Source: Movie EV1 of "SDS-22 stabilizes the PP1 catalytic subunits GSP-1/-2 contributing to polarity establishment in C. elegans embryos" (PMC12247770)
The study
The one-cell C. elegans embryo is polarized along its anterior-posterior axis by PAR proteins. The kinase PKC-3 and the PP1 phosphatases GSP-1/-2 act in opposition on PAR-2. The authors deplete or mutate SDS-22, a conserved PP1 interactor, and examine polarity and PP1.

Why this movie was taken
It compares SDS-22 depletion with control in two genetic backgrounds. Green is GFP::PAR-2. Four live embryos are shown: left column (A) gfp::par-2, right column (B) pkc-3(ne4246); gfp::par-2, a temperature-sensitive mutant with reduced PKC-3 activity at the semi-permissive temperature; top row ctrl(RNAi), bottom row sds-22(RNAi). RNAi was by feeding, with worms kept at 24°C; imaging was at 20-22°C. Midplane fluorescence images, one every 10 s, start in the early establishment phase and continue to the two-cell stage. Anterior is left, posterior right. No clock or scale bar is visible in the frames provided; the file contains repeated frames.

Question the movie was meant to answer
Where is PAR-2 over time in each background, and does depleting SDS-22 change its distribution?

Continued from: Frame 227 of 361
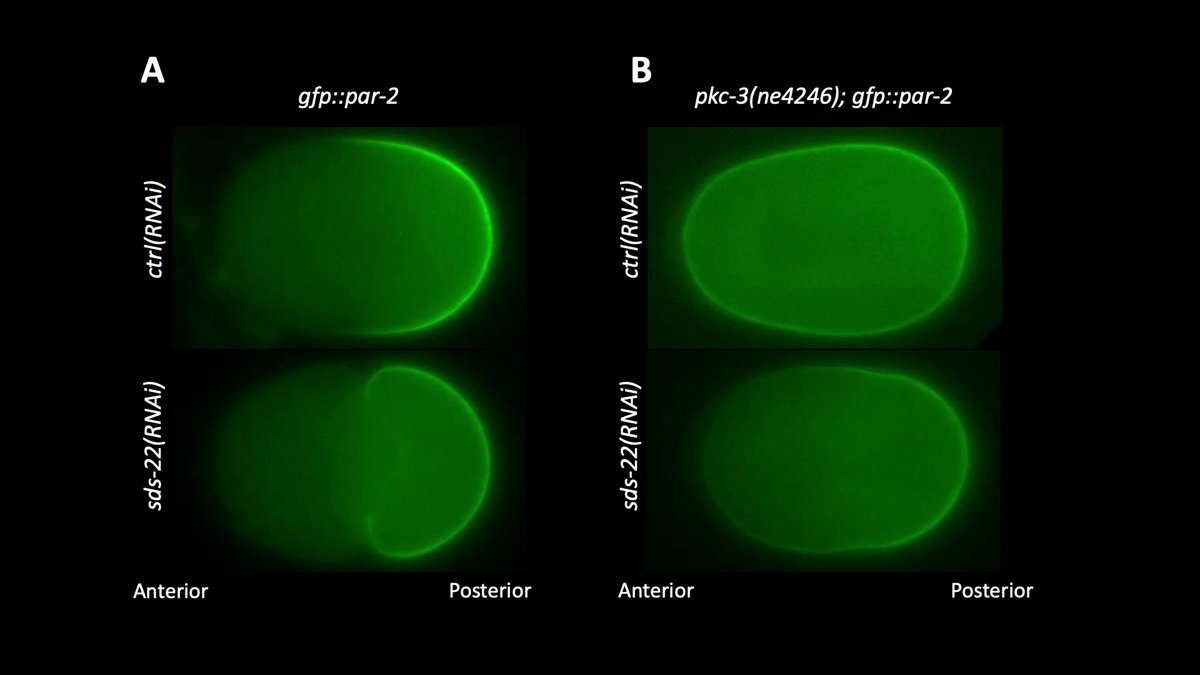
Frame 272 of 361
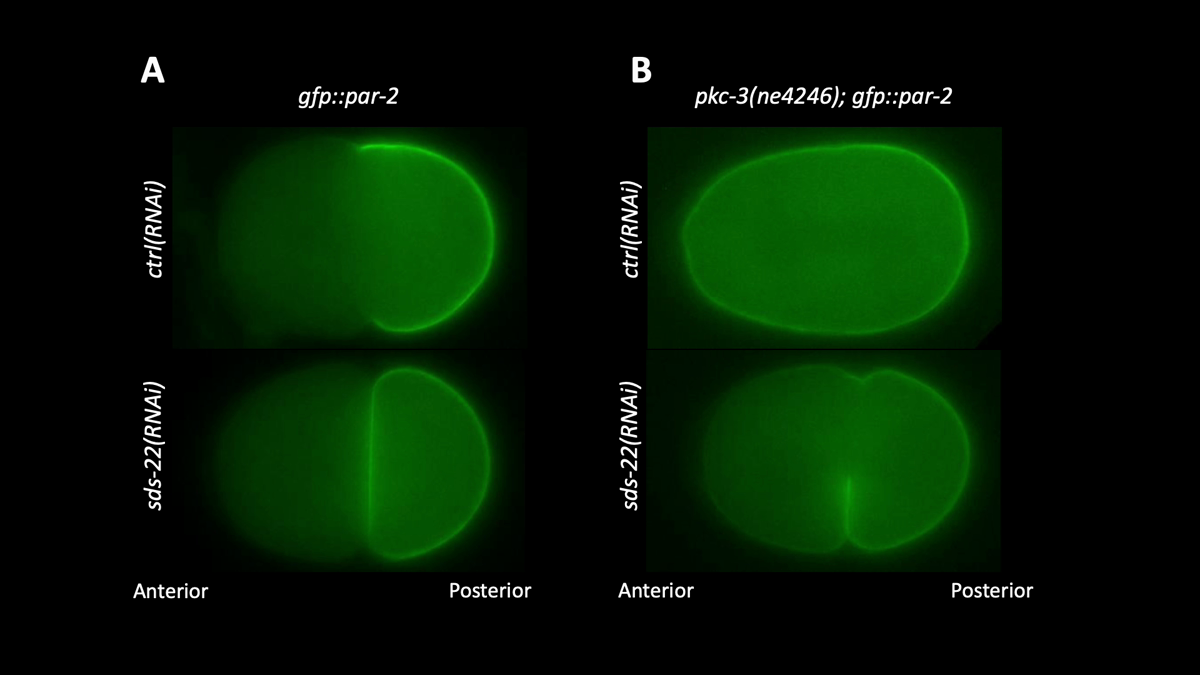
The gfp::par-2; sds-22(RNAi) zygote completes its furrow. The two ingressing edges meet, and a continuous PAR-2-lined boundary now separates a larger anterior AB cell from a smaller posterior P1. PAR-2 also stays on P1's outer cortex and its cytoplasm remains brighter than AB's, so SDS-22 depletion has not prevented asymmetric division here.

In pkc-3; sds-22(RNAi), the ring closes lopsidedly: one flank drives in to about a third of the cell's width while the other stays a shallow dent. Asymmetric ingression is normal in this zygote, and other work attributes it to anillin limiting myosin in the ring [PMC12013513]. PAR-2 is bright along the new fold, though two apposed membranes could double the signal, and the anterior rim remains barely detectable.

The gfp::par-2 control begins cytokinesis last in the interval, with shoulders forming at the PAR-2 edge. It took roughly two minutes longer to get from pronuclear meeting to furrowing than its sds-22(RNAi) counterpart, a difference in pace that one embryo each cannot assign to SDS-22. The pkc-3 control has not furrowed; its anterior end becomes more pointed, yet PAR-2 still encircles it.

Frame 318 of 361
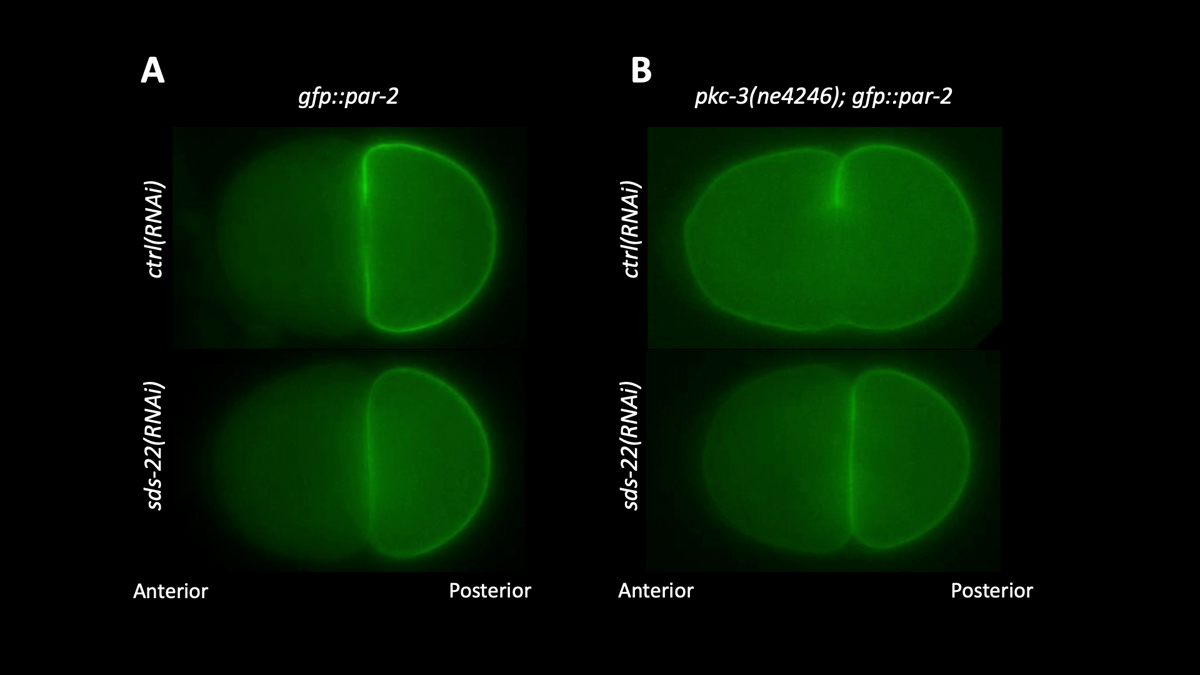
The remaining zygotes divide, and PAR-2 is partitioned according to the pattern each one carried in. In the gfp::par-2 control, PAR-2-lined cortex folds in from both flanks. One flank leads early, the other then deepens, and the edges join late in the interval. P1 inherits the PAR-2 cortex and brighter cytoplasm, while AB's outer cortex stays nearly free of PAR-2.

The pkc-3; sds-22(RNAi) zygote finishes earlier: its lagging flank catches up and the ring closes to form a straight boundary. PAR-2 marks that boundary and P1's rim but is barely detectable around AB. The pkc-3 control now furrows too, with one flank driving in while the other only dents, and PAR-2 still lines the prospective AB cortex as well as P1's. This contrast fits SDS-22 helping PP1 keep PAR-2 on the membrane when PKC-3 is weak, though it rests on one embryo each. The furrow sits only slightly posterior, so size asymmetry is not obviously abolished.

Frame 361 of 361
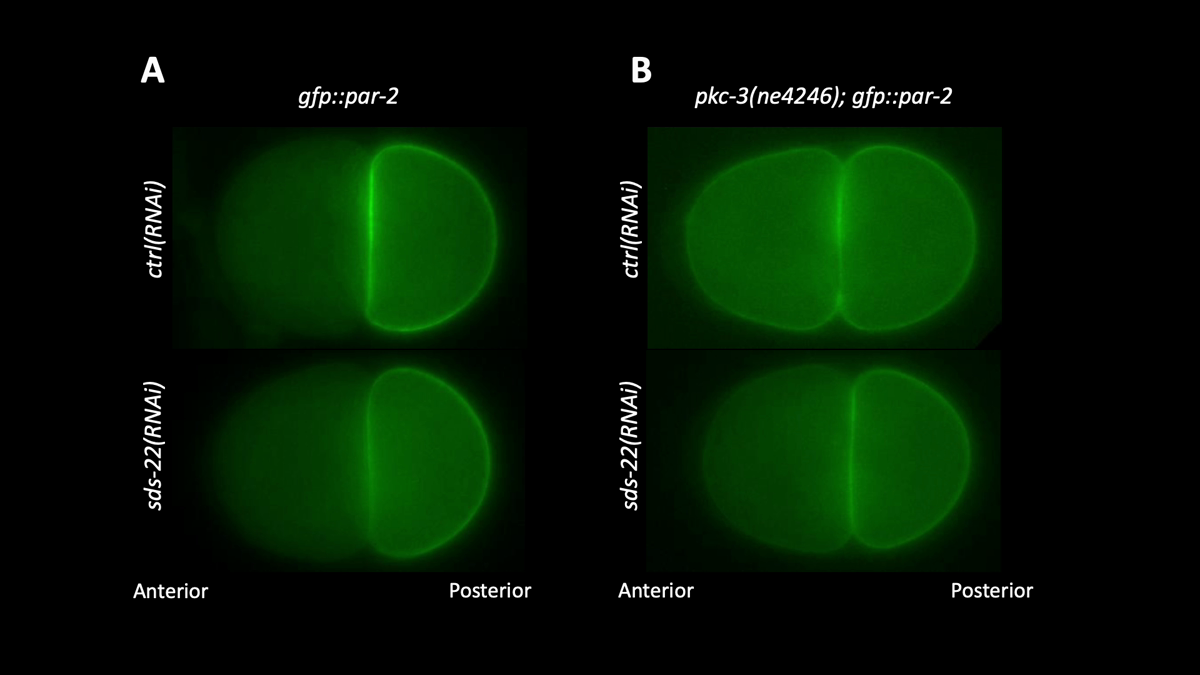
The pkc-3 control completes its division last, and both daughters inherit PAR-2. The leading furrow edge creeps inward first; late in the interval the lagging flank folds in and a boundary comes to span the cell, still faint in one stretch, so full closure is not certain. PAR-2 remains around AB as well as P1, and cytoplasmic PAR-2 is equal in the two, as expected if too little PKC-3 activity remains to exclude it. P1 is only slightly smaller than AB, which takes about 53% of the length.

The gfp::par-2 control's new boundary straightens and its PAR-2 line evens out, probably as the apposed membranes settle after closure, while AB's outer cortex stays nearly clear. Both sds-22(RNAi) embryos are held on their last image throughout, so their stillness carries no biology. In them P1's cytoplasm stays brighter than AB's, including in the pkc-3 background.

Thus SDS-22 depletion leaves a posterior domain in place with normal PKC-3, though a shorter one at pronuclear meeting, and with weak PKC-3 it accompanies largely restored anterior exclusion. Both fit SDS-22 aiding PP1 in PAR-2 loading, though PP1 activity was not seen and each condition is one embryo.

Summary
The zygote's axis depends on a balance: PKC-3 keeps PAR-2 off the membrane, and PP1 (GSP-1/-2) lets it load. Times are frame numbers; each 10-s image is repeated four or five times, so the file spans about 14 min.

At frame 1, PAR-2 covers about 45% of the outline in the gfp::par-2 control and 38% in gfp::par-2; sds-22(RNAi). It encircles the pkc-3 control and is posteriorly biased, with a weaker anterior rim, in pkc-3; sds-22(RNAi). Pronuclei meet at about 40–53 in three zygotes and at 79 in the pkc-3 control. The pairs centre, and in both controls they visibly turn off the long axis (66–127). Nuclei fade from about 101 in the sds-22(RNAi) zygotes and later in the controls. Furrowing begins at about 201 (gfp::par-2; sds-22), 220 (pkc-3; sds-22), 266 (gfp::par-2 control) and 283 (pkc-3 control). From meeting to furrow takes about 6–6.6 min in the sds-22(RNAi) zygotes and 8 min in the controls. Starting stage cannot explain that, but sds-22(E153A) embryos in companion movies show no consistent shortening. P1 inherits PAR-2 in all four; AB is clearly lined only in the pkc-3 control.

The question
The movie answers this for one embryo per condition. With normal PKC-3, PAR-2 stays posterior whether or not SDS-22 is depleted, but at pronuclear meeting its domain is shorter after depletion, about 37% against 47% of the outline (frames 44–53). The same measurement finds a similar shortening in the companion movie of sds-22(E153A). By mitosis the control's domain has drawn back and the difference is small (121–181). With weak PKC-3, PAR-2 coats the whole cortex in the control, including the anterior pole and later AB, although a weak posterior bias builds from about frame 90. After SDS-22 depletion it is strongly biased: posterior cortex is about 2.3 times as bright as anterior by frame 49, with a residual anterior rim that becomes barely detectable by division. So depletion reduces PAR-2's reach in both backgrounds, most visibly in the sensitized one, as expected if SDS-22 supports PP1. Unequal dimming and uncertain focus limit the numbers, and PP1 itself was not imaged.

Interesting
1. The pkc-3 control forms a waist resembling a pseudocleavage furrow without any PAR-2 boundary (frames 53–66), and the companion movie's pkc-3 control forms a deeper one. Contractility may be patterned even when PAR-2 is not. I am fairly sure of the furrow. Imaging myosin (NMY-2) and PAR-6 with PAR-2 would show whether anterior PARs still segregate. Both sds-22(RNAi) zygotes lack a deep furrow, but sds-22(E153A) embryos make one, so this is probably not a general effect of SDS-22 loss.

2. In both controls the joined pronuclei swing off the long axis (frames 66–127), while in both sds-22(RNAi) zygotes the pair stays near the axis until it fades, or one pronucleus is lost from view first. The control and sds-22(E153A) embryos of the companion movies differ in the same way. Rotation might be altered, or occur out of the focal plane, or the nuclei may simply open sooner. Confidence is low to moderate. SDS-22 and PP1 also control the centriole kinase ZYG-1 [PMC5289615], so a centrosome route is possible. Three-dimensional imaging of tubulin and histone in many embryos would test this.

3. In the gfp::par-2 control, PAR-2 appears transiently on inward streaks and on spots beside the pronuclei (frames 84–97). They could be membrane tubules pulled by dynein, which can carry PAR-2 [PMC2924899], microtubule-bound PAR-2 or centrosomes. I am fairly sure they exist, unsure of their identity. Co-imaging membrane, tubulin and centrosome markers, plus GPR-1/2 depletion to reduce cortical pulling, would separate these.

